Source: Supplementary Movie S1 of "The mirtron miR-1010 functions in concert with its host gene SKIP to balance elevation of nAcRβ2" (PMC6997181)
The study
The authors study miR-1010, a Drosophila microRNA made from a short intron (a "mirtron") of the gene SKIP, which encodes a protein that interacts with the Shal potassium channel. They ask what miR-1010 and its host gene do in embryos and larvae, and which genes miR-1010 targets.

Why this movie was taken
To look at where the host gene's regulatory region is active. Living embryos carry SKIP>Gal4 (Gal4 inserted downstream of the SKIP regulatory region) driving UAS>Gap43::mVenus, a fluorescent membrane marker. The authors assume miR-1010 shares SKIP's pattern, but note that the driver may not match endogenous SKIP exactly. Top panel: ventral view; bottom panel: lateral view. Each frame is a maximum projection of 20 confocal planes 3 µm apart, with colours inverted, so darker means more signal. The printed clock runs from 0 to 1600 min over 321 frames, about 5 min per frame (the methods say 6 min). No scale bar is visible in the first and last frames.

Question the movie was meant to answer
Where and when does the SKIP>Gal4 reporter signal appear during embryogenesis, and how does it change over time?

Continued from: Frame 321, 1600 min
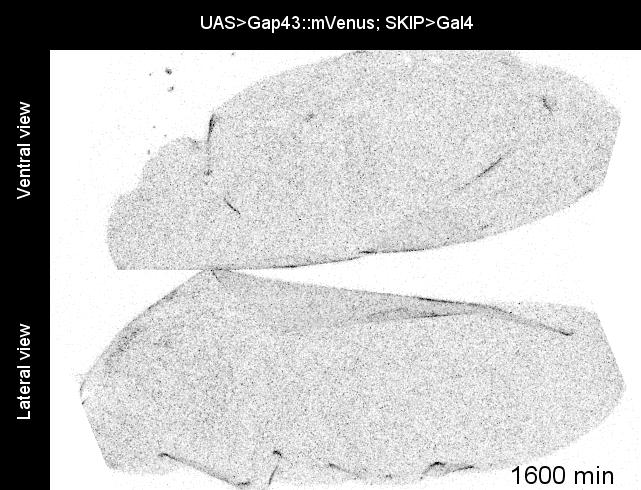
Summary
The SKIP regulatory region makes Gal4, which drives membrane-bound mVenus, so signal reports past and present activity with a lag. No convincing expression appears at 0 min. In the laterally viewed embryo, a few tail-pole cells label first, spreading by 165 min, followed by scattered trunk cells (165 to 265). The ventrally viewed embryo shows bilateral cord signal from about 365, with a midline process by about 435.

From 530 to 865 min, a segmental row of cells grows lengthwise, dendrite-like processes, several with a ventral process that is probably an axon. Large lateral clusters and round mid-body cells, probably on the gut, also express.

Between 465 and 1515 min the cord signal moves away from the tail by about 20% of body length, fastest around 765 to 965, while its V of nerves lengthens, consistent with cord condensation. Body movements, probably muscle-driven, start near 460 and repeatedly change the view without evidence of changed expression; at 1165 to 1175 they show the lateral embryo's other flank, with the same neuron row. The lateral animal leaves its shell between 1415 and 1420 min; the other leaves head first from 1535, tail still inside at 1585 and gone by 1590.

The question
The movie answers this partly. Expression is sparse, starts at the tail pole and spreads to trunk cells (265 min), becomes segmental and neuronal, adds cord-end signal and nerves (1065), and lasts until hatching. The side views at 1165 to 1175 and 1245 to 1250, and the V of nerves at 1275, show it best; the empty shells at 1600 mean departure, not silencing.

Cell shape identifies many cells as neurons, but not their types, and the gut and lateral-cluster assignments are inferred. The authors' legend lists the CNS, axons leaving it and neuromuscular junctions; no muscle is marked here, so junctions cannot be confirmed, and many of the labelled processes belong to neurons in the body wall. Onset is blurred by reporter lag, noise and unknown starting stage; shutdown could be hidden by stable mVenus. With two embryos and a possibly unfaithful driver, endogenous SKIP or mature miR-1010 expression remains untested.

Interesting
First, about one bipolar neuron per segment labels, on both flanks of one embryo, resembling dorsal bipolar dendrite neurons, which sense stretch in larvae (PMC4506125). I am fairly confident of the cell class, less of the identity. Co-staining for Elav and a subtype marker would test it; calcium imaging during stretch in SKIP or miR-1010 mutants would test function.

Second, the cord-end cluster may be axon terminals of tail sensory neurons, not cell bodies as I assumed. It joins nerves that reach almost to expressing tail cells (1535 min), but contacts are unresolved, and it appears (365) before those nerves are visible, which suits cell bodies, so confidence is low. A nuclear reporter would show any local cell bodies; ablating the tail neurons should remove the signal if it is terminals.

Third, round mid-body cells and large lateral clusters suggest non-neuronal expression, perhaps enteroendocrine cells and oenocytes. Independent movement makes a gut location likely; the identities are guesses. The clusters lie beside the posterior neurons of the row and not the most anterior, as oenocytes, restricted to A1 to A7 (PMC5536354), would. They label patchily, with two strong on one flank and six on the other of the same embryo, possibly through mosaic driver activity. Prospero and oenocyte markers, plus SKIP and miR-1010 in situ hybridisation, would check both.

